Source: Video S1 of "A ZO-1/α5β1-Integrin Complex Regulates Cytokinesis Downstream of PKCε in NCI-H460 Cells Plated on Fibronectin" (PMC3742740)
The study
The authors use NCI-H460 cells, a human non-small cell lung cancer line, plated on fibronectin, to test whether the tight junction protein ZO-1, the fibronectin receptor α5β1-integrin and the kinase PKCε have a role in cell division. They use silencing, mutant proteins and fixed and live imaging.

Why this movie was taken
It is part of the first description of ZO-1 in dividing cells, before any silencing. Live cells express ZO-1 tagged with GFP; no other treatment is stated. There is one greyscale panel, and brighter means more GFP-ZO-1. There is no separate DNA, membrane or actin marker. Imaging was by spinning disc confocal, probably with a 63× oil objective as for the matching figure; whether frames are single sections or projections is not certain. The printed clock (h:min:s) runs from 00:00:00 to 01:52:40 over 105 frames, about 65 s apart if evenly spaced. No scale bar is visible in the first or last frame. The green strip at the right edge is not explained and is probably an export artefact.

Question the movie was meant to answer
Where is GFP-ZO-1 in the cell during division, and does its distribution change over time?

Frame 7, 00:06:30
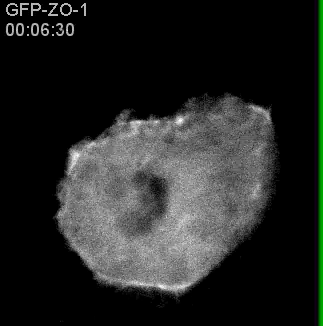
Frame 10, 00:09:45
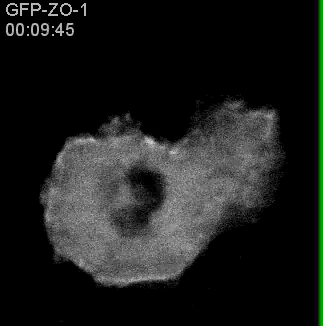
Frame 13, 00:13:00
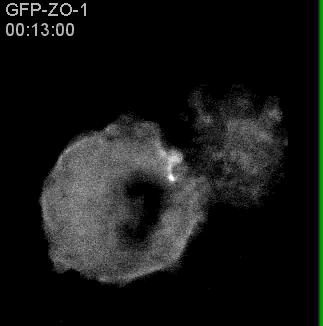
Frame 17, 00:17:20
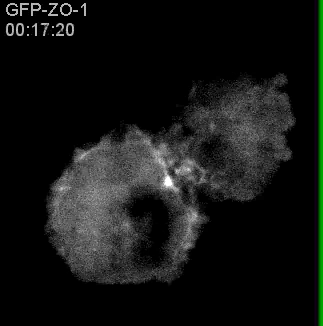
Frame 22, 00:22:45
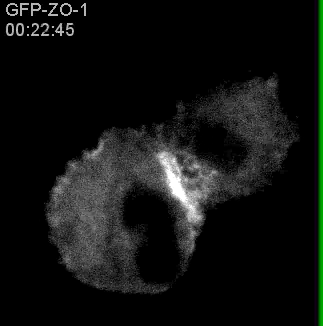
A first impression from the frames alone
ZO-1 travels inward with one furrow tip and leaves the opposite tip unmarked. Seen: small GFP-ZO-1 foci on the faster-ingressing flank merge into a hook by 11:55. The hook follows the cleft inward, becomes a bright bar at 15:10 and a compact wedge at the division site by 17:20. The opposite flank also turns concave but has no matching focus. Known: ZO-1 can bind actin, and adherent cells often furrow unevenly. Inference: ZO-1 may be carried by, or may reinforce, the more contractile part of the ring. It could also tether folded membrane or mark the side with less matrix hold. A uniform equatorial ring of ZO-1 would not look like this. Membrane pile-up and a single section remain alternatives.

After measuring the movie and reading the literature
ZO-1 follows the earlier side of the furrow
In the one dividing lung cancer cell filmed with fluorescent ZO-1, the protein gathers on the side of the cleavage cut that starts first and moves inward with it; the other side starts about three minutes later, is dim and blurred in this section and shows ZO-1 within minutes, so the event is most likely the furrow recruitment already published and a lasting one-sided mark is not shown.

When a cell cuts itself in two, the furrow need not close evenly. The first reader saw GFP-ZO-1 ride inward on the faster side and leave the other side bare. In the only GFP-ZO-1 cell available (1 of 1), the first part holds and the second is uncertain. The tests that would decide it, a z-stack, a membrane dye and further cells, cannot be run here.

The focus is real. From f10 to f15 it moves from (151,142) to (174,187), slowing at the division site, while it brightens from 1.6 to at least 3 times the near daughter's cytoplasm. Its peak is clipped by the display from about f14. Hook, bar and wedge are as described.

That side starts about three frames earlier. From f9 to f11 both sides gain similar depth; from f11 to f12 the upper-left gains more, where its tip is harder to place. 'Earlier' is safe and 'faster' is not. In one control movie without GFP-ZO-1, one flank also indents about a minute earlier.

The opposite tip is dimmer at similar depth, which favours a real difference. But its edge is blurrier in f9-f11, though not in f12, and the far daughter is dim throughout, so it may lie outside the focal plane. Later it is not bare: a streak appears on that flank by f17-f19 and a bright focus on the far-daughter face from f16. Its sector ratio doubles by f16, partly through fading cytoplasm; the absolute rise is clear only by f19-f21.

Cause is untested. Bright cortex elsewhere did not furrow, but it is off the equator and so a weak test of ZO-1 as driver. Folded membrane and sweeping of earlier patches both remain open.

The paper already describes ZO-1 accumulating at the constriction along the cell edges and in the furrow. Figure 1A prints this very cell with arrows on the same flank and calls the images confocal sections. It does not discuss the two flanks. Fixed cells in Figures 2C and 4A show ZO-1 at the neck; one mutant-expressing cell in 3E has an off-centre dot.

Adhesion-dependent uneven furrows are known in HeLa cells, and enriched leading edges in worm zygotes.

Verdict: most likely the published furrow recruitment, seen in one section of one cell. Leading-edge enrichment of ZO-1 stays possible at about 12%.

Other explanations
Alternatives to the main reading: 1. Real leading-edge enrichment, lagging edge marked later (about 12%): for, tip difference at similar depth and little absolute LR rise until f19; against, probable focus confound and only 1 cell.
2. ZO-1 drives the earlier or faster side (about 3%): no test in this movie. The bright bottom cortex that does not furrow is weak evidence against, because it is off the equator and touches a neighbour in f1.
3. Saturation, drift or splice artefact (<3%) for the existence of the focus: its path is seen before clipping; clipping does limit its measured brightness from f14. The one sharp jump, f44-f45, is outside the window.
The rest (about 17%) is undecided.
Possible contributors, compatible with any of these: membrane folding or bleb pile-up (bleb-like outline at f12-f13, ruffled cleft f16-f20; no membrane marker), and sweeping of earlier UL patches by cortical flow (patches at f3-f7; not tracked continuously).

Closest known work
Nearest: PMC3742740 (source; opened): same cell, same furrow accumulation. Left as new: only the timing difference between flanks, in 1 cell and confounded by focus.
PMC4949487 (passages read): in HeLa cells adhesion makes the furrow bottom ingress less than the top, and on high fibronectin one daughter is shorter. Same: uneven furrows and unequal daughters on fibronectin. Differs: top-bottom asymmetry, no ZO-1 in the passages read.
PMC12013513 (passages read): in C. elegans zygotes one edge of the ring leads and cortical components enrich there through earlier, stronger flow. Same: enriched leading edge. Differs: organism and proteins.
PMC5177604 (abstract only): membrane-targeted ECT2 gives unilateral furrowing. PMC7349700 (abstract only): unilateral furrows in multinucleate Dictyostelium enrich myosin II and cortexillin.

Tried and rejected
A clear 'faster flank': not supported, since f9-f11 gains are similar, though f11-f12 and threshold 45 favour UL. Automatic flank tips after f12 fail because the neck breaks up in the section. Fixed-axis UL/LR labels mislabel the focus from f14, so positions were used. My first draft read the LR gain mainly from ratios; grey levels show it is small before f19. It also called the focus unsaturated; its peak is clipped from f14. Nine searches gave no paper on one-sided ZO-1 in a furrow, weak evidence since only open titles and abstracts are searched.

